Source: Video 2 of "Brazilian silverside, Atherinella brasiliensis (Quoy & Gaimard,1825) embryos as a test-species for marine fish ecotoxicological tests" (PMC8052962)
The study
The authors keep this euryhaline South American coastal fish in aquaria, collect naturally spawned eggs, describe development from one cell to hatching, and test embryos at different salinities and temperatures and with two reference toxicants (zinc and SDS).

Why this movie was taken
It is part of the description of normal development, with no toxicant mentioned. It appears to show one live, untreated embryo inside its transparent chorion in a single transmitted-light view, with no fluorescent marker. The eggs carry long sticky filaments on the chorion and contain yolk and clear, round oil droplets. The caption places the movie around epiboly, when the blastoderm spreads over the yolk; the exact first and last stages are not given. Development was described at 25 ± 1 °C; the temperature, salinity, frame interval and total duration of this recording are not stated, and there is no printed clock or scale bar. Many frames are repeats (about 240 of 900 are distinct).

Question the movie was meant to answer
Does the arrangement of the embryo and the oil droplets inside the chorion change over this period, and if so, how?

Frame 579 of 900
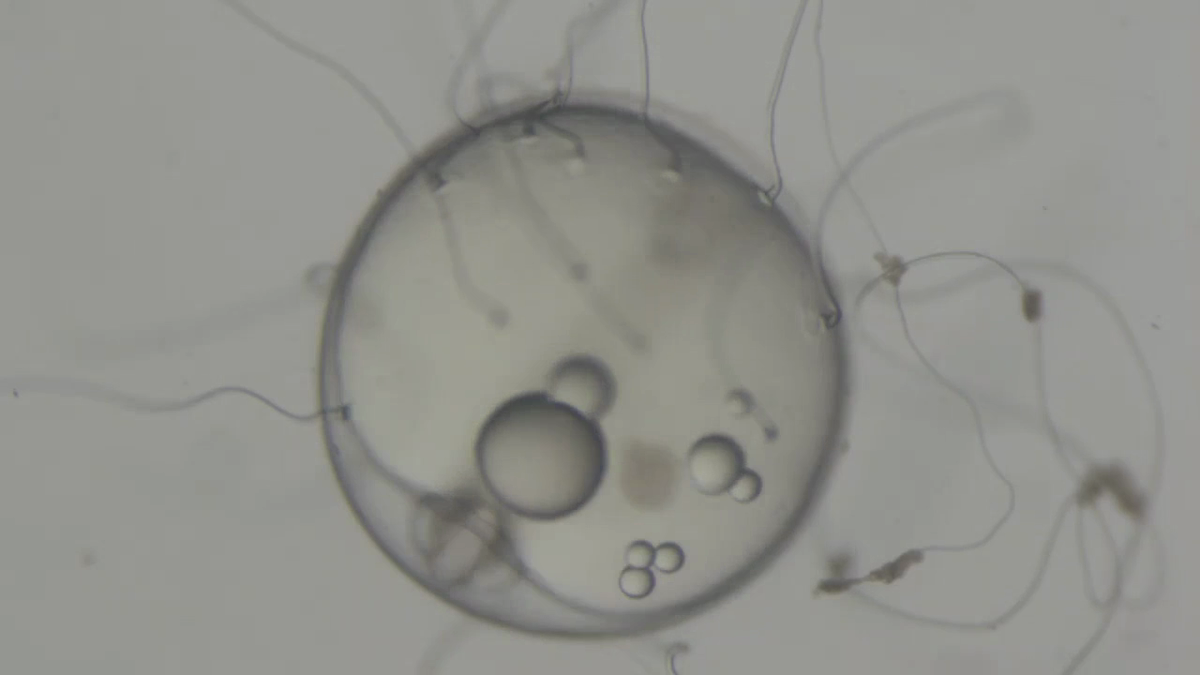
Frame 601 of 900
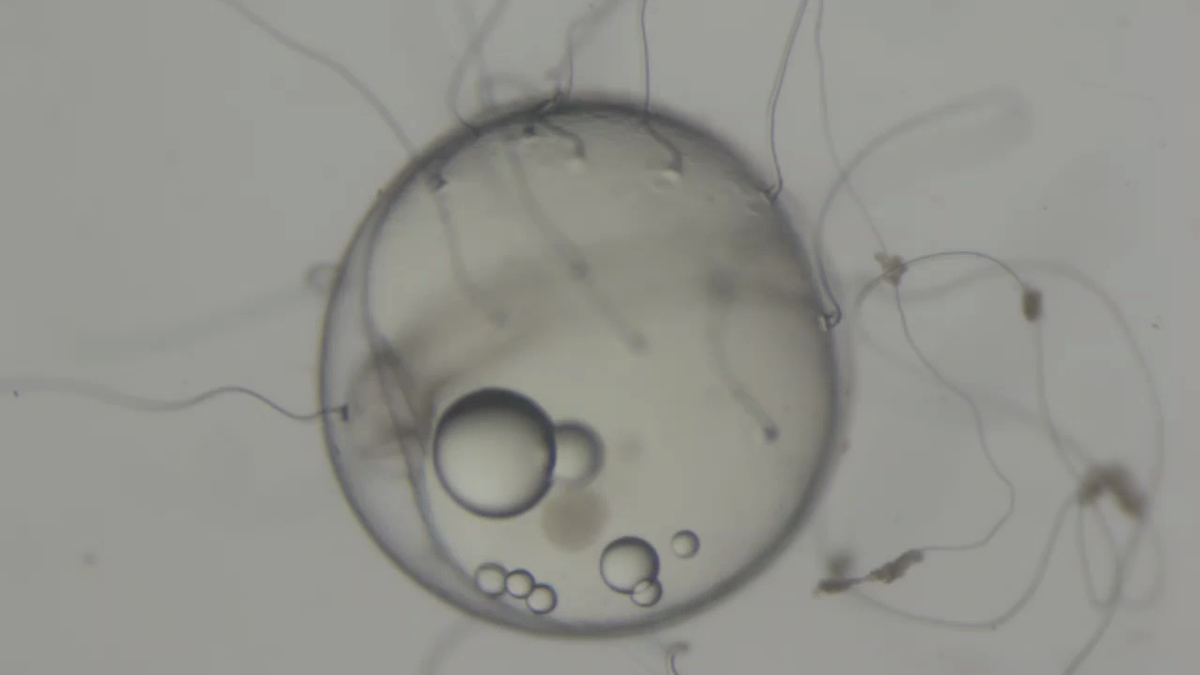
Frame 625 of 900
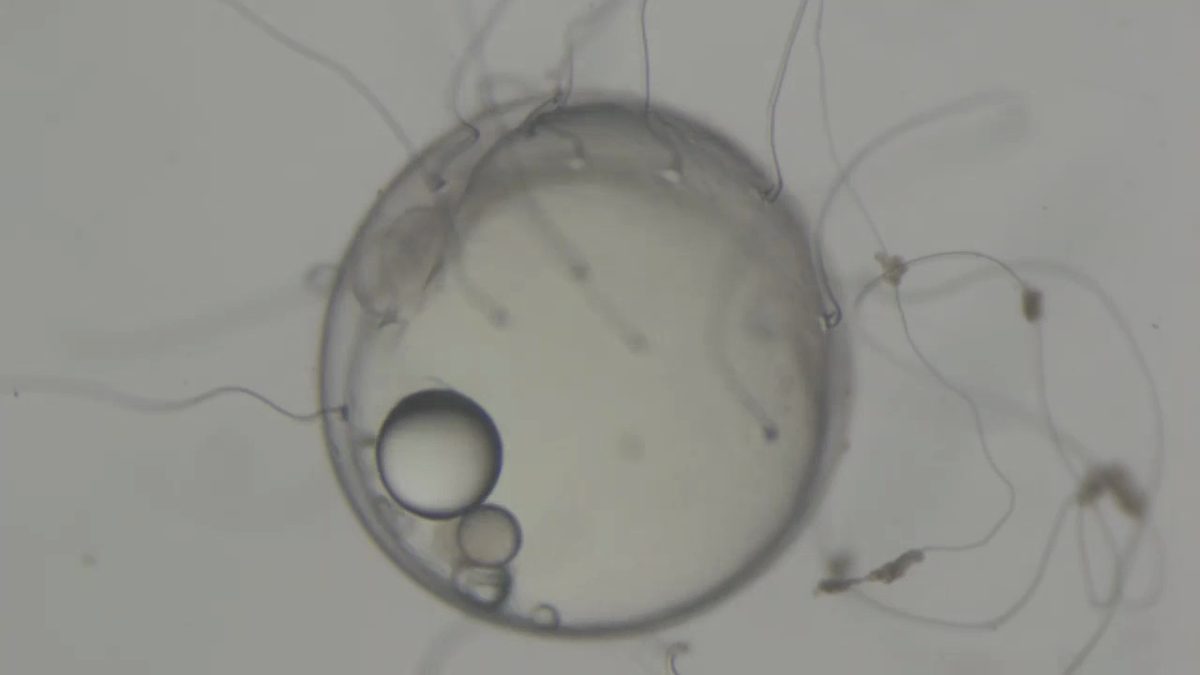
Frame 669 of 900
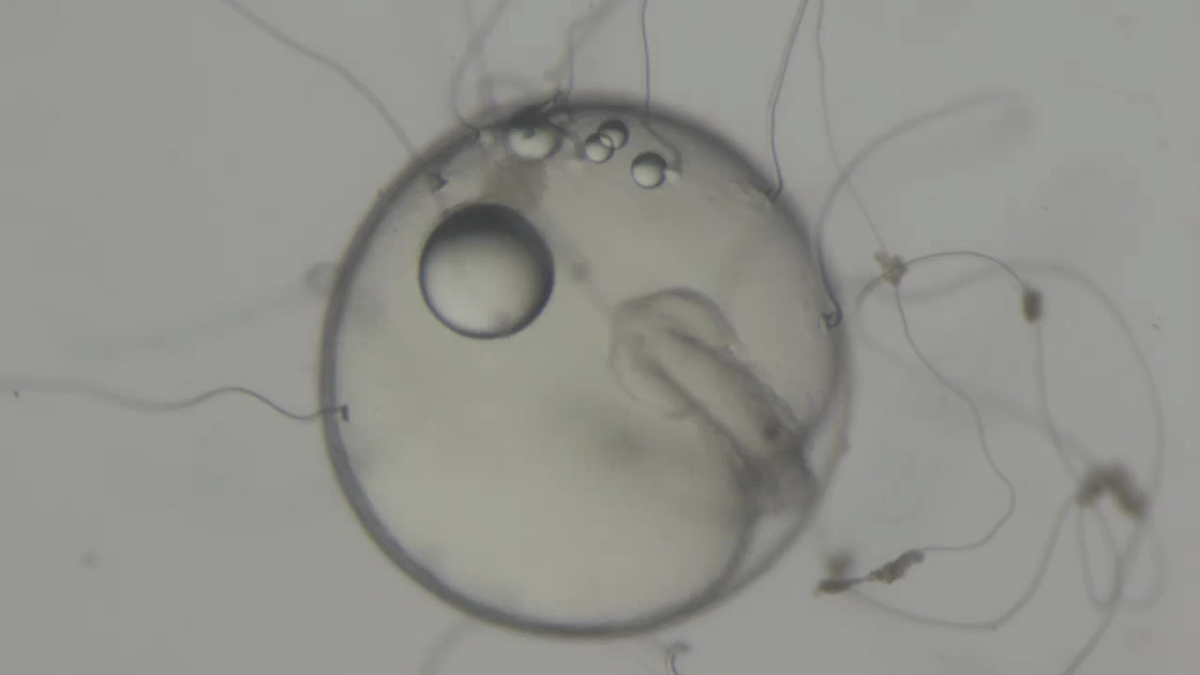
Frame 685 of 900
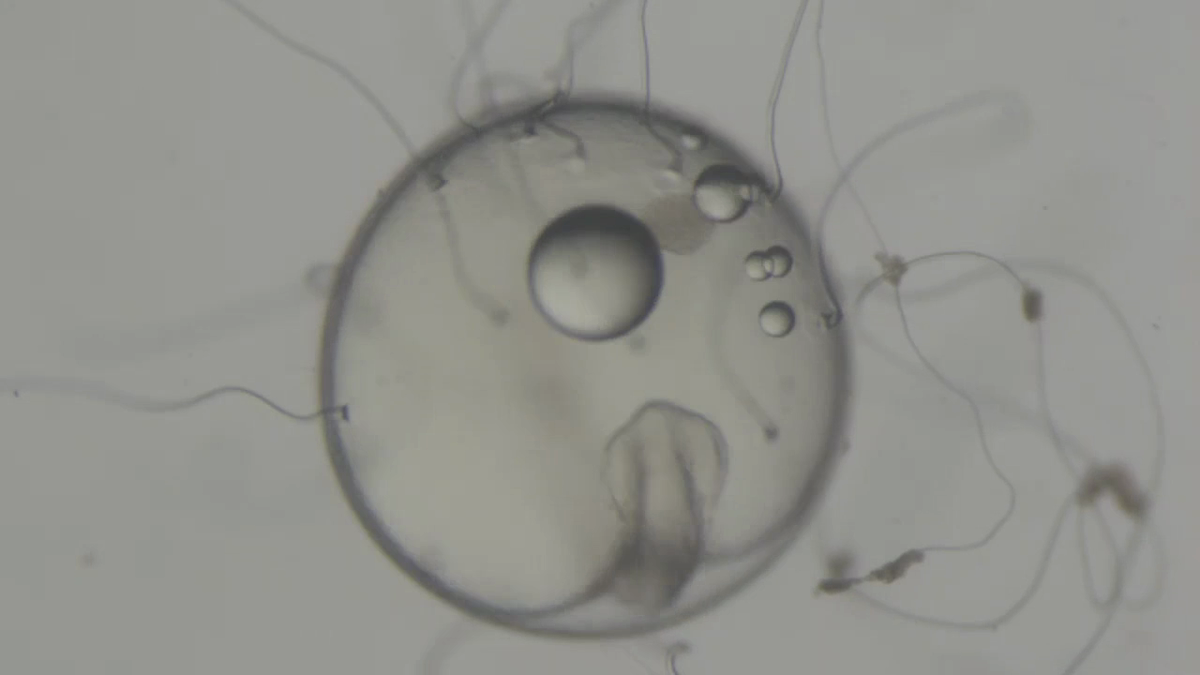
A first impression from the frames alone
After one reversal the embryo turns in a single sense for about 1.7 revolutions. Seen: filament attachments stay fixed while head, trunk shadow and droplets repeatedly circle in the same sense, through a dorsal, profile and dorsal sequence. There is no oscillation back after the reversal near 560. Established: rhythmic yolk or blastoderm contractions and embryo rotation within the chorion occur in other fish and are often rocking. Inference: persistent one-way turning implies a chiral or travelling drive, or surface cilia, instead of simple settling or random twitching. No wave, cilia or muscle twitch is resolved. A slow external fluid flow is unlikely to act through a chorion that does not move, but convection from illumination heating is not excluded.

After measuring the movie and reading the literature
Silverside embryo circles its egg shell tail first
In one filmed egg, a young silverside embryo circled about one and a half times inside its still shell, moving tail first, and the only reversal of its turning on screen came as its other flank turned to the viewer, so an inborn left or right twist need not be the cause.

What could not be tested comes first: this is one embryo with one reversal, with no siblings, lamp or tilt control or fast imaging. The cause of the turning is therefore inferred.

The turning itself is real. The shell's filaments stay put while the large oil droplet travels 574 degrees clockwise between frames 575 and 899, with 31 degrees of backward steps. A measure that needs no clicking agrees: 65 of 73 steps are clockwise after frame 625, and the total from 575 is about 1.5 turns. The embryo nearly stalls at the end, its heading slipping back about 22 degrees.

The first reader inferred a chiral or travelling drive. From the embryo's own point of view the motion is tail first: in 39 of 39 intervals on screen after the reversal, and 36 of 39 in a three-dimensional estimate. In the earlier, anticlockwise phase it is again tail first, in 14 of 14 by both measures. In the blurred bridge between them the result is weak (10 of 10 on screen, but most steps tiny), and the end-on pause at frames 515-571 was only viewed.

Between the phases the embryo shows us its other flank. Rotation about its left-right axis keeps one sign, while yaw, the part a chiral motor would fix, changes from -96 to +410 degrees. About 80 percent of the rotation is about the line of sight. So a push along the head-tail axis, with weight and buoyant oil holding the turning axis upright, would suffice.

Points against: one flip is one coincidence. Yaw exceeds pitch late in the film, so this reading needs the gravity constraint, and gravity's direction is not recorded. Clicks were unblinded; with realistic click error about 87-96 percent of intervals stay tail first. A drive that turns chiral late, an unsteady heat-driven flow, or settling that also turned the embryo over are not excluded. Cilia and contractile waves are both unseen. Video 1 shows a cleavage-stage egg with almost no rotation, which is the wrong age for a control.

The source paper says the embryo starts to move inside the chorion with relocation of the oil and a changed centre of gravity; its developmental figures and supplement are stills or tables. The nearest paper opened, on hake, describes embryo and yolk rotating passively to a new balance as the head grows heavier. What remains new is the tail-first direction and the tie between flank and screen sense, in one embryo. Filming siblings and rolling eggs over would test it.

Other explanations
1. Chiral drive (first reader's inference). For: one screen sense for 1.5 turns; yaw is the largest late component (+410 deg, 30 of 39 steps). Against: early yaw sums to -96 deg, 11 of 14 steps opposite. A drive that became chiral only after frame 575 is not excluded. About 0.15.
2. Lamp convection, dish flow or tilt. For: no lamp or tilt control. Against: a lab-fixed torque has no reason to reverse as the flank changes (1 of 1 event), and the chorion does not move. Unsteady flow plus coincidence not excluded. About 0.15.
3. Passive settling as head weight and oil position change (hake account, PMC10959951; source authors' 'center of gravity'). For: droplets fuse and relocate in this period; may well cause the reorientation around 511-575. Against: 1.5 further turns; if the view is vertical, gravity gives no torque about that axis. About 0.15 as sole cause.
4. Random rocking or twitches. Against: 65 of 73 click-free steps one way, droplet backtracking 31 of 605 deg. Under 0.05.
5. Stage or camera rotation, splice, focus. Against: fixed filaments; continuous frame sequences; the 897-899 jump is mainly a brightness change at the end. Under 0.02.
6. Embryo sliding or growing over a still yolk. Against: droplets circle with the head through more than a turn. Deeper yolk has no marks, so partial slip is not excluded. About 0.03.

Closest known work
Nearest: PMC10959951 (opened; hake embryo-oil drop assembly). Same: embryo and yolk rotate in the perivitelline space while embryo and oil rearrange. Differs: explained as passive re-equilibration when the head grows heavier, bringing the tail to the oil; no multi-turn rotation or tail-first direction in the passages read.
PMC5465322 (opened; annual killifish epiboly): embryos in the chorion can make rotational movements, corrected as drift. Direction relative to the body not given in those passages.
PMC4133173 (opened; cod egg buoyancy): no match for rotation.
PMC8052962 (source, opened): movement inside the chorion noted for this very film.
What is left as new: in 1 embryo, tail-first direction and a screen sense that reversed with the flank shown. Leads from memory, untested: yolk rotation in pike eggs, rhythmic waves in medaka blastoderm, ciliary rotation of amphibian embryos. Ten searches found no such report, but cover titles and abstracts of open papers only, so absence is weak evidence.

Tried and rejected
Stage or camera rotation: rejected by filament registration. First droplet tracker gave no output and was replaced by a ring filter. Droplet angle before about frame 520 was set aside: the droplet lies near the egg centre (r/R up to about 0.2) and its apparent angle rises clockwise overall, even in 385-511, against the head and the click-free measure; I regard it as droplet rearrangement within the yolk, but it is a measurement that does not agree. Pure pitch rotation rejected: yaw and roll are also large. First body-frame run used a left-handed frame, redone right-handed. Clicks were unblinded, so a click-free polar correlation was added; it confirms both screen senses but not tail-first direction. Before frame 380 it gives no net rotation (-11 deg over 87 steps). Waves or twitches not sought: frame interval unknown. Staging against the paper's hours suggests very roughly 4-5 h for 579-899; not used as evidence.

